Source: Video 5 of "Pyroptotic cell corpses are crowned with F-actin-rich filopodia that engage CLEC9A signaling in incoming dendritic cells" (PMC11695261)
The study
The authors trigger inflammasomes in macrophages, which leads to pyroptosis, a lytic form of cell death, and use live imaging to examine cell structure and actin during the process.

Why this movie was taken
Most of the imaging used cells attached to glass. Here mouse bone marrow-derived macrophages are kept in suspension on PEG-coated glass that prevents stable adhesion. They were primed with LPS for 4 h, then given nigericin (an NLRP3 activator) together with SiR-actin, and imaged at once. The caption says 'nigericin or vehicle'; this file is taken to be the nigericin condition, though no label in the frames says so. Green: PLCδ-PH-GFP, a probe that binds PIP2 and marks the plasma membrane. Magenta: SiR-actin, a dye for F-actin. Left panel, merge; middle, membrane alone; right, actin alone (both single channels in inverted grey, dark = bright signal). Spinning disk confocal Z-stacks, probably shown as projections. 25 frames; printed clock 0 to 48 min, about 2 min apart. Scale bar 5 µm.

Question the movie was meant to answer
How do the plasma membrane and F-actin of macrophages not attached to a surface change over time after nigericin?

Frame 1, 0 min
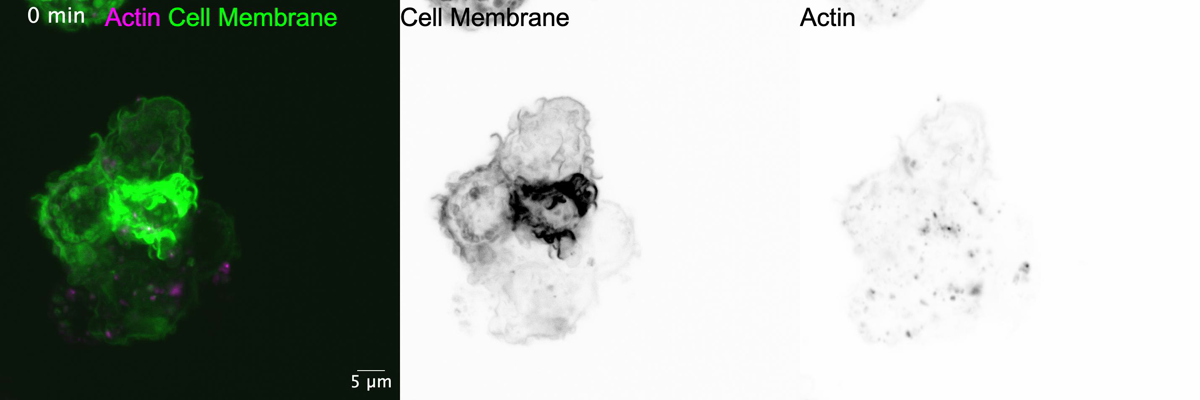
These bone marrow-derived macrophages have clumped together, about five cells holding on to one another because the PEG-coated glass gives them no firm footing. Their plasma membranes are intact and still carry reserve surface: PLCδ-PH-GFP, bound to PIP2 on the inner leaflet, outlines curled ruffles and folds, clearest on the uppermost cell and the round cell beside it. The central cell is far brighter than its neighbours, probably because it expresses more probe and is heavily folded, so brightness between cells is not a measure of PIP2.

Beneath the membrane, an F-actin cortex normally supports these folds, partly through PIP2-binding linker proteins. Here SiR-actin shows only scattered puncta and very faint outlines. The dye has only just been added, so this probably reflects incomplete loading rather than a missing cortex; the puncta could be actin patches or dye held in endosomes.

In other work, LPS priming raises NLRP3 levels, and nigericin then drives potassium out of the cell, triggering inflammasome assembly, caspase-1 activation and gasdermin D pores, with NINJ1 promoting final membrane rupture. None of these molecules is labelled here. The experiment asks how membrane and actin change when adhesion cannot shape the dying cell. No cell yet shows pyroptotic ballooning.

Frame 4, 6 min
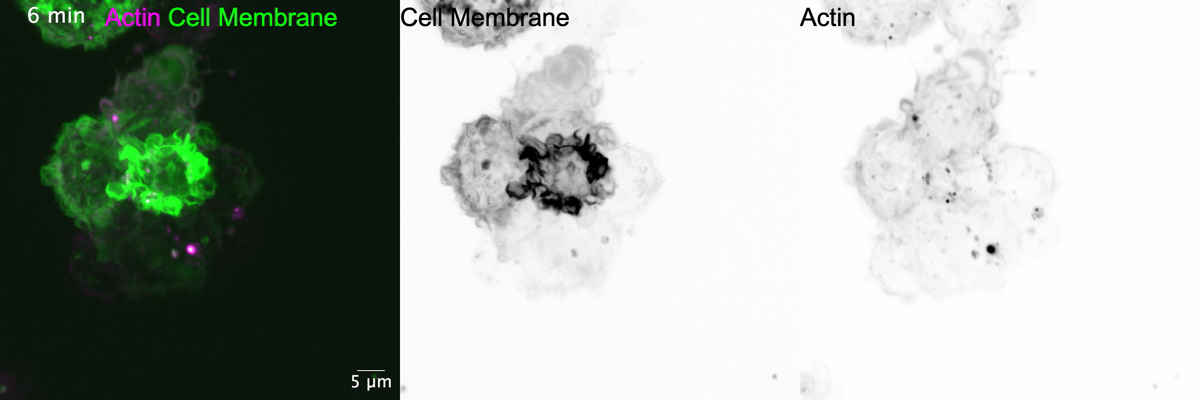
The uppermost macrophage has changed abruptly while its neighbours have not, so the response is not synchronous. At 4 min its membrane was still rimmed with folds; by 6 min that sharp PLCδ-PH-GFP rim has faded to haze around a smooth disc about 7 µm wide. SiR-actin is largely excluded from the disc and fills a small smooth crescent beside it. The disc is therefore probably its rounded nucleus, filled with probe freed from the membrane, with a first bleb beside it. Calcium entering through gasdermin D pores could activate phospholipase C and consume PIP2, as proposed in other work (PMC8748731), releasing the probe and weakening membrane-cortex attachment. The movie measures neither step, and with no dye-entry marker, rupture is not established.

This cell's F-actin has not vanished: SiR-actin shows arcs and loops along its edge. Thin beaded threads, positive for both markers, now radiate from it; they could be filopodia or retraction fibres. In an adherent macrophage from the same study, filopodia likewise appear a few minutes before the membrane probe collapses. Some of the SiR-actin gain is dye loading, since other cells' outlines also sharpen slightly. The central and round cells keep strong membrane signal and folds, although the central cell's folds look rounder and more swollen, possibly an early change.

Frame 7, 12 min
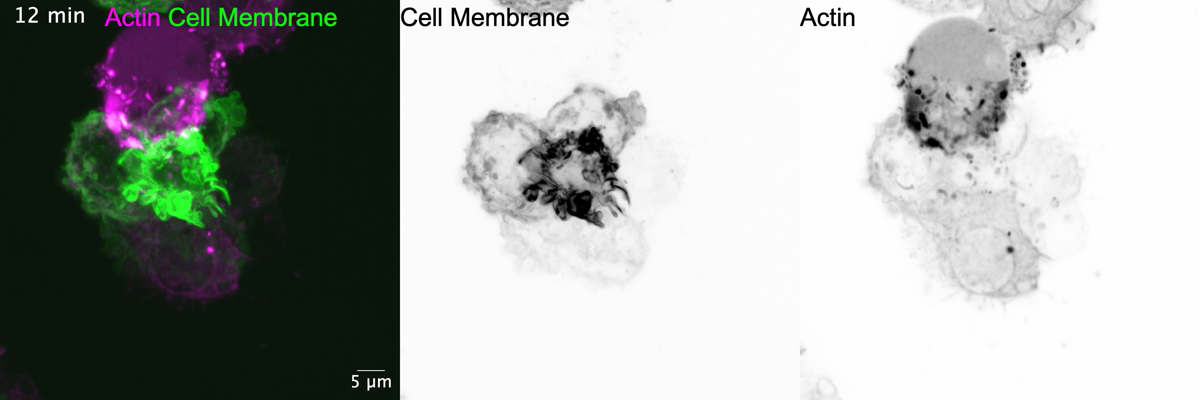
The uppermost macrophage has gone from losing its membrane signal to ballooning lysis. By 8 min its PLCδ-PH-GFP is almost gone, both from the membrane and from the disc, so the probe has probably leaked out, implying openings large enough for protein (gasdermin pores or NINJ1-dependent rupture, neither labelled). SiR-actin floods the cell and fills a smooth cap around the dye-poor nucleus, with a smaller bleb on its flank. By 10–12 min the cap is a dome nearly 20 µm wide with diffuse signal and no distinct actin rim, as expected of membrane freed from its cortex. F-actin is concentrated in clumps and rods beside the neighbours, probably cortical remnants. Easier dye entry probably explains much of the gain, so it need not mean new polymerization. As this cell's membrane signal disappears, another probe-positive macrophage becomes visible beside its base, up and right of the central cell.

Other cells are following. A weakly labelled macrophage right of the central cell has a folded PLCδ-PH-GFP rim until 10 min; by 12 min only haze remains, like the first cell at 6 min. A cell at the field's upper edge gains SiR-actin from 10 min. The lowest cell gains it by 12 min, with fine spikes on its edge and a dye-poor round region about 11 µm wide, either its nucleus or an overlapping neighbour. The central cell's folds are thin and leaf-like again.

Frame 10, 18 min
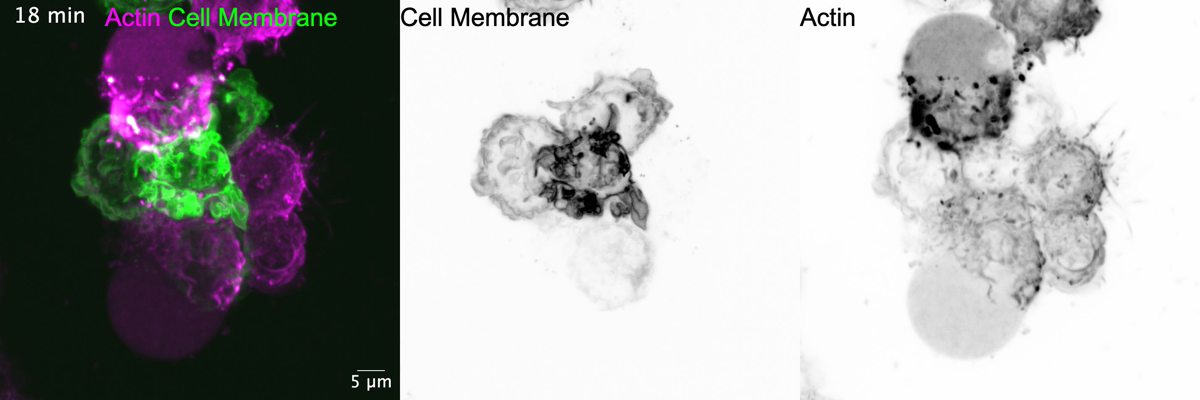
A second macrophage has ballooned. The lowest cell, which took up SiR-actin by 12 min, put out a smooth dome within the next 2 min; it grew from about 16 µm wide at 14 min to 20 at 16 and 21 at 18, slowing as it went. Its earlier dye gain was therefore probably permeabilization. Water probably drives the swelling; in other macrophage work, swelling precedes rupture and balloon-like protrusions coincide with loss of membrane integrity (PMC6294780). Again the dome has diffuse SiR-actin but no cortical rim or detectable PLCδ-PH-GFP, while F-actin puncta and filaments stay in the cell body: one side of the membrane seems to lift off a cortex that persists elsewhere. A weak, round PLCδ-PH-GFP outline about 13 µm wide remains over this body, probably a separate overlapping macrophage that has not lysed.

The right-hand macrophage that lost its probe rim floods with SiR-actin by 14 min, and the one below it, with no clear probe, follows by 16. In the upper cell, probe loss precedes dye entry, as in the first cell, which favours permeabilization over slow loading. It also shows straight actin protrusions, one reaching roughly 8 µm at 16 min, yet neither cell has formed a large dome. Cells that keep their probe stay dye-poor. The central, round and upper-right cells keep membrane probe and folds, some of the central cell's now broad and looped.

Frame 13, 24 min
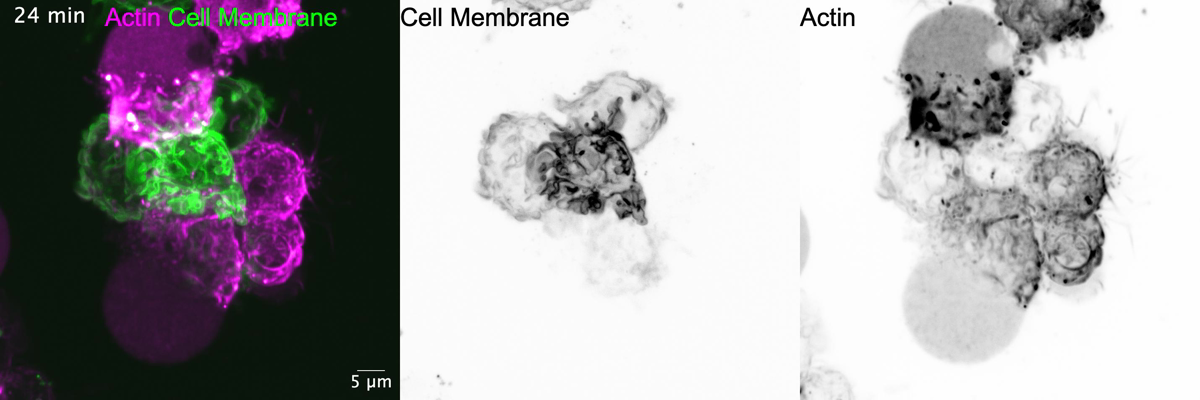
The burst macrophages have reached a plateau: both domes hold almost the same size for 4–6 min, the second at about 21 µm, and F-actin clumps and filaments persist in the cell bodies. This fits swelling that ends once osmotic differences run down or the membrane opens further, with the detached cortex not simply dissolving. Another smooth dome appears at 20 min from a cell at the edge of the field, so lysis continues one cell at a time.

The two SiR-actin-rich macrophages on the right keep gaining dye, strongest along their cortex and protrusions. Each also carries a faint smooth bulge beyond its actin edge, without a distinct actin rim. The upper cell's bulge is clear at 20–22 min and has largely gone by 24; the lower cell's, about 10 µm broad but low, is still there. Membrane can therefore lift locally without a large dome forming, perhaps because more of their cortex stays attached.

The central, round and upper-right cells remain unburst. The upper-right cell loses its pointed folds and rounds up, perhaps by mild swelling, while the central cell's densest PLCδ-PH-GFP patches dim and spread. Unfolding, PIP2 loss or bleaching could explain that dimming, but the probe has not collapsed as it did in the first cell.

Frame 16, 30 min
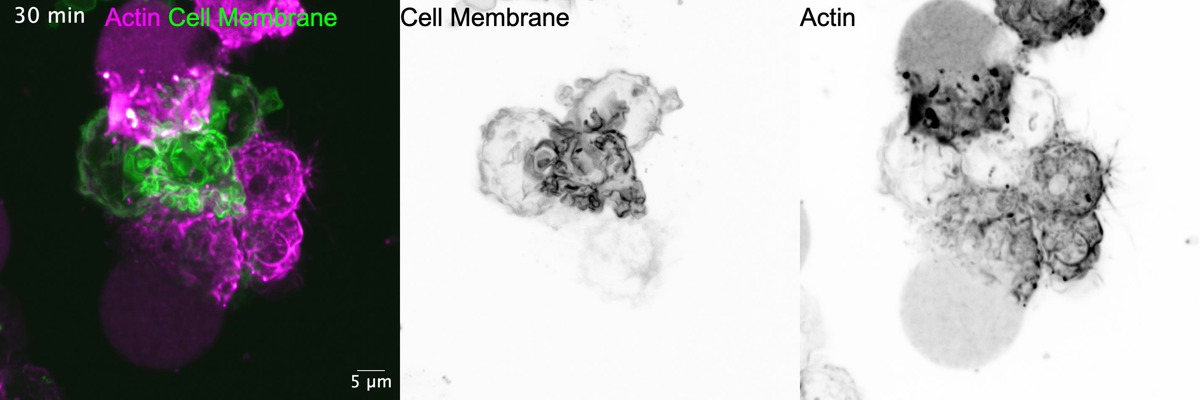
The macrophages that still hold their membrane probe are remodelling their surface, while the lysed cells barely change. From 26 min the upper-right cell extends a lobed membrane pocket, about 4 µm across by 28 min and still present at 30. PLCδ-PH-GFP outlines it, but SiR-actin is detectable mainly as a thin line at its base. It may be a small bleb lifting off the cortex, but this cell is so poorly loaded with dye that an actin-filled ruffle remains possible. Unlike the large domes, it keeps its probe, so this membrane probably still contains PIP2.

The round cell's wrinkled edge becomes smoother by 30 min, and the central cell's folds open into rounder loops, consistent with mild swelling drawing on reserve membrane. Their probe dims only gradually.

The two SiR-actin-rich neighbours keep their cortex and protrusions. The faint bulge beside the lower one keeps its size to 28 min, then loses its smooth outline by 30, so it collapses instead of becoming a large dome. Dye entry alone therefore does not commit a cell to large-scale ballooning within this time.

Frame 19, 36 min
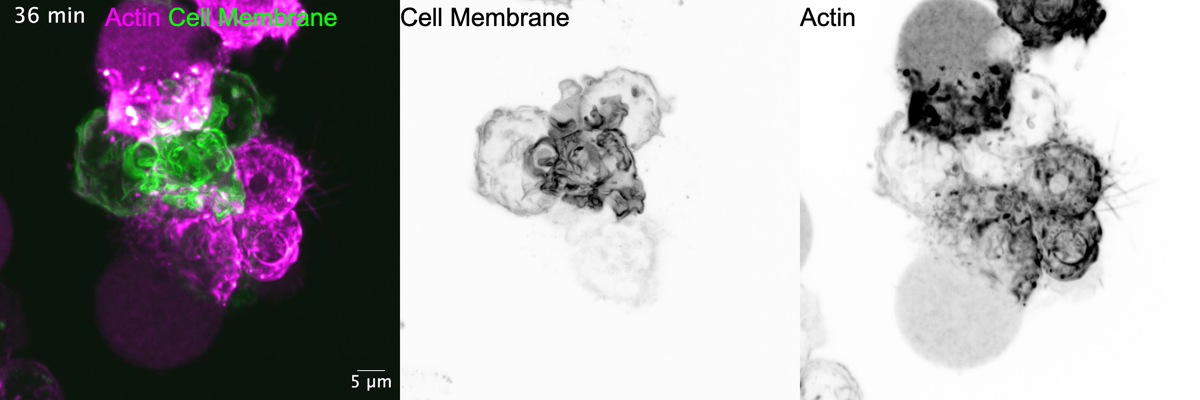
The macrophages that keep their membrane probe continue to reshape their surface without lysing. The upper-right cell's pocket shrinks and fades from 34 min and is only a faint stub by 36, so it was reversible, unlike the large domes. A retracting bleb or a collapsing ruffle would both fit; SiR-actin still does not decide between them. Beside that cell, a sheet positive for PLCδ-PH-GFP gradually widens over the first burst cell's body. It probably belongs to the upper-right or central cell; contact with the corpse might draw it out, but the projection could simply overlay them. Over the second corpse, the weakly labelled macrophage pushes small PLCδ-PH-GFP lobes past its edge from 32 min, behaviour expected of a live neighbour rather than corpse membrane. The central cell's folds stay sharp and its brightness stops falling, so its earlier dimming was neither probe collapse nor simply steady bleaching.

The upper SiR-actin-rich macrophage's straight protrusions still reach 5–6 µm but no longer lengthen and now hold much the same positions. They look more like stable or stalled bundles than filopodia still extending. Its cortex persists, and neither SiR-actin-rich cell balloons. The lysed cells' domes and actin remnants hardly change, supporting the plateau.

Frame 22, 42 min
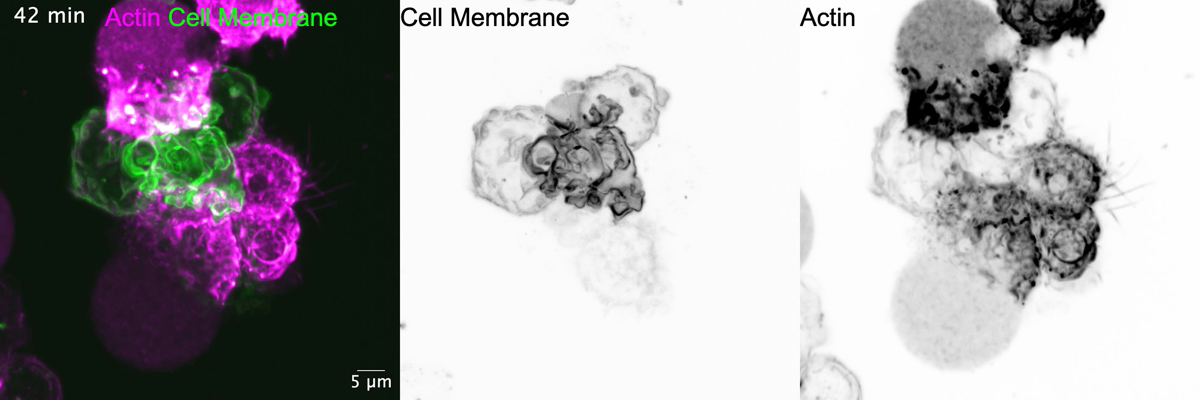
Of the macrophages in the cluster, those that keep PLCδ-PH-GFP are still reshaping their surface, while the lysed cells stay at their plateau. The upper-right cell's stub stays thin through 40 min, then broadens by 42 into a lobe about 3 µm long near the earlier pocket. Repeated extension and retraction suggests a surface that is still actively controlled, which probably needs ATP and a working cortex. SiR-actin remains too weak there to separate ruffling from blebbing.

The probe-positive sheet over the first corpse hardly widens: its pointed edge draws in and leaves a smoother, rounded patch. This weakens the idea of steady spreading over the corpse. The weakly labelled macrophage over the second corpse extends more small lobes past its edge. The central cell's folds shift but keep their sharpness and brightness. The round cell's free edge creeps outward by about half a micrometre, perhaps by slight swelling or flattening.

The two SiR-actin-rich cells keep their cortex without ballooning, and the upper one's straight protrusions are now almost stationary. The domes and actin remnants do not visibly change, so no new lysis is seen in this cluster.

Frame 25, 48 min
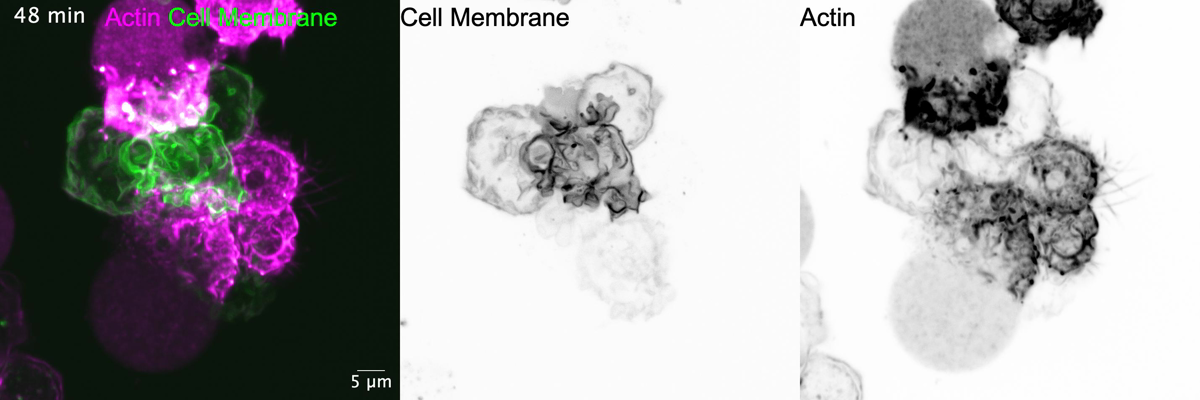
The unburst macrophages keep moving their surface until the movie ends, and no further cell in the cluster lyses. The upper-right cell's new lobe is still present at 44 min, then flattens and fades by 48, completing a second cycle of extension and retraction. The probe-positive sheet over the first corpse re-extends from 46 min and becomes broad and angular, so its earlier halt was a pause. The weakly labelled macrophage over the second corpse now shows a fringe of small lobes, and two rounded, faintly labelled pockets appear beneath the round and central cells by 46 min. The central cell redraws its lower folds into a sharper corner. PLCδ-PH-GFP stays on these membranes, arguing against large probe-permeable openings, though small gasdermin pores remain possible.

The round cell's free edge moves out by roughly another 0.6 µm, which could be slight swelling or flattening. In the lower SiR-actin-rich cell, an actin ring 6–7 µm wide and the arcs crossing it persist, so its permeabilized body keeps ordered F-actin.

The domes and actin clumps persist, so in suspended cells too, ballooning membrane separates from F-actin that largely stays behind. Whether the survivors resisted nigericin or are merely delayed remains open.

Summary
Macrophages under NLRP3 activation die one at a time, and membrane and actin come apart when they do. At 0 min the clumped cells have intact, folded membranes. The uppermost cell's PLCδ-PH-GFP rim fades by 6 min and is nearly gone by 8 as SiR-actin floods in; a smooth cap at 8 min becomes a dome nearly 20 µm wide by 10–12. The lowest cell, dye-positive by 12 min, balloons to 16 µm by 14 and about 21 µm by 18. Both domes then plateau, while actin clumps and filaments persist in the cell bodies. A third dome appears at the field edge at 20 min.

A right-hand cell loses its weak probe rim by 12 min and gains SiR-actin by 14; the cell below it gains dye by 16. Both keep cortex and protrusions and form only small bulges that collapse by 24–30 min. Gasdermin pores, osmotic water entry and NINJ1 rupture would explain this order, but none is measured here. The central, round and upper-right cells, and probably a weakly labelled one over the second corpse, keep the probe and unfold, swell slightly or extend lobes without lysing.

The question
The movie answers this partly. Dying suspended macrophages can form large, smooth, one-sided domes with no distinct actin rim, while F-actin stays behind in the body: from 8–12 min for the first cell, 14–18 for the second, persisting to 48. An adherent macrophage from the same study also forms smooth domes beside a spiky actin-rich body, so stable adhesion to glass is not needed for this separation, although the cells still adhere to one another.

Early actin change cannot be judged, because dye loading and permeabilization both raise SiR-actin. Domes lack detectable PIP2 probe, so their outline comes from diffuse dye. Following the first cell relies on the 4–8 min frames, as the cluster shifts. One cluster, an unlabelled condition and no vehicle comparison leave nigericin dependence unproven.

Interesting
SiR-actin enters cells abruptly and in sequence, and only some then form large domes. Probe loss precedes dye entry in two cells. In the study's adherent movies, wild-type macrophages load dye one by one over 45 min while Gsdmd-deficient ones stay almost unlabelled, so gasdermin-dependent permeabilization is the likelier cause here. Failing dye efflux pumps could contribute, since SiR-actin is pumped out of some cell types (PMC12684325). Adding a membrane-impermeant DNA dye, verapamil and suspended gasdermin D-deficient cells would separate these.

Both fully seen domes swell from the cluster's free face, away from neighbours. Cell contacts may reinforce the cortex there, or free membrane may simply meet less resistance. The pattern is clear but rests on two cells, so the cause is a guess. Isolated cells could be compared with pairs in non-adhesive microwells, with and without myosin inhibition.

The upper-right macrophage twice extends and withdraws a lobe (26–36 and 42–48 min) beside one corpse, and a weakly labelled macrophage grows small lobes over the other from 32 min. This could be blebbing, ruffling, or a response to dead-cell material; I am confident only that the lobes form and that the first cell's are reversible. A genetically encoded F-actin reporter, an ESCRT-III marker and phosphatidylserine blocking would help distinguish them.

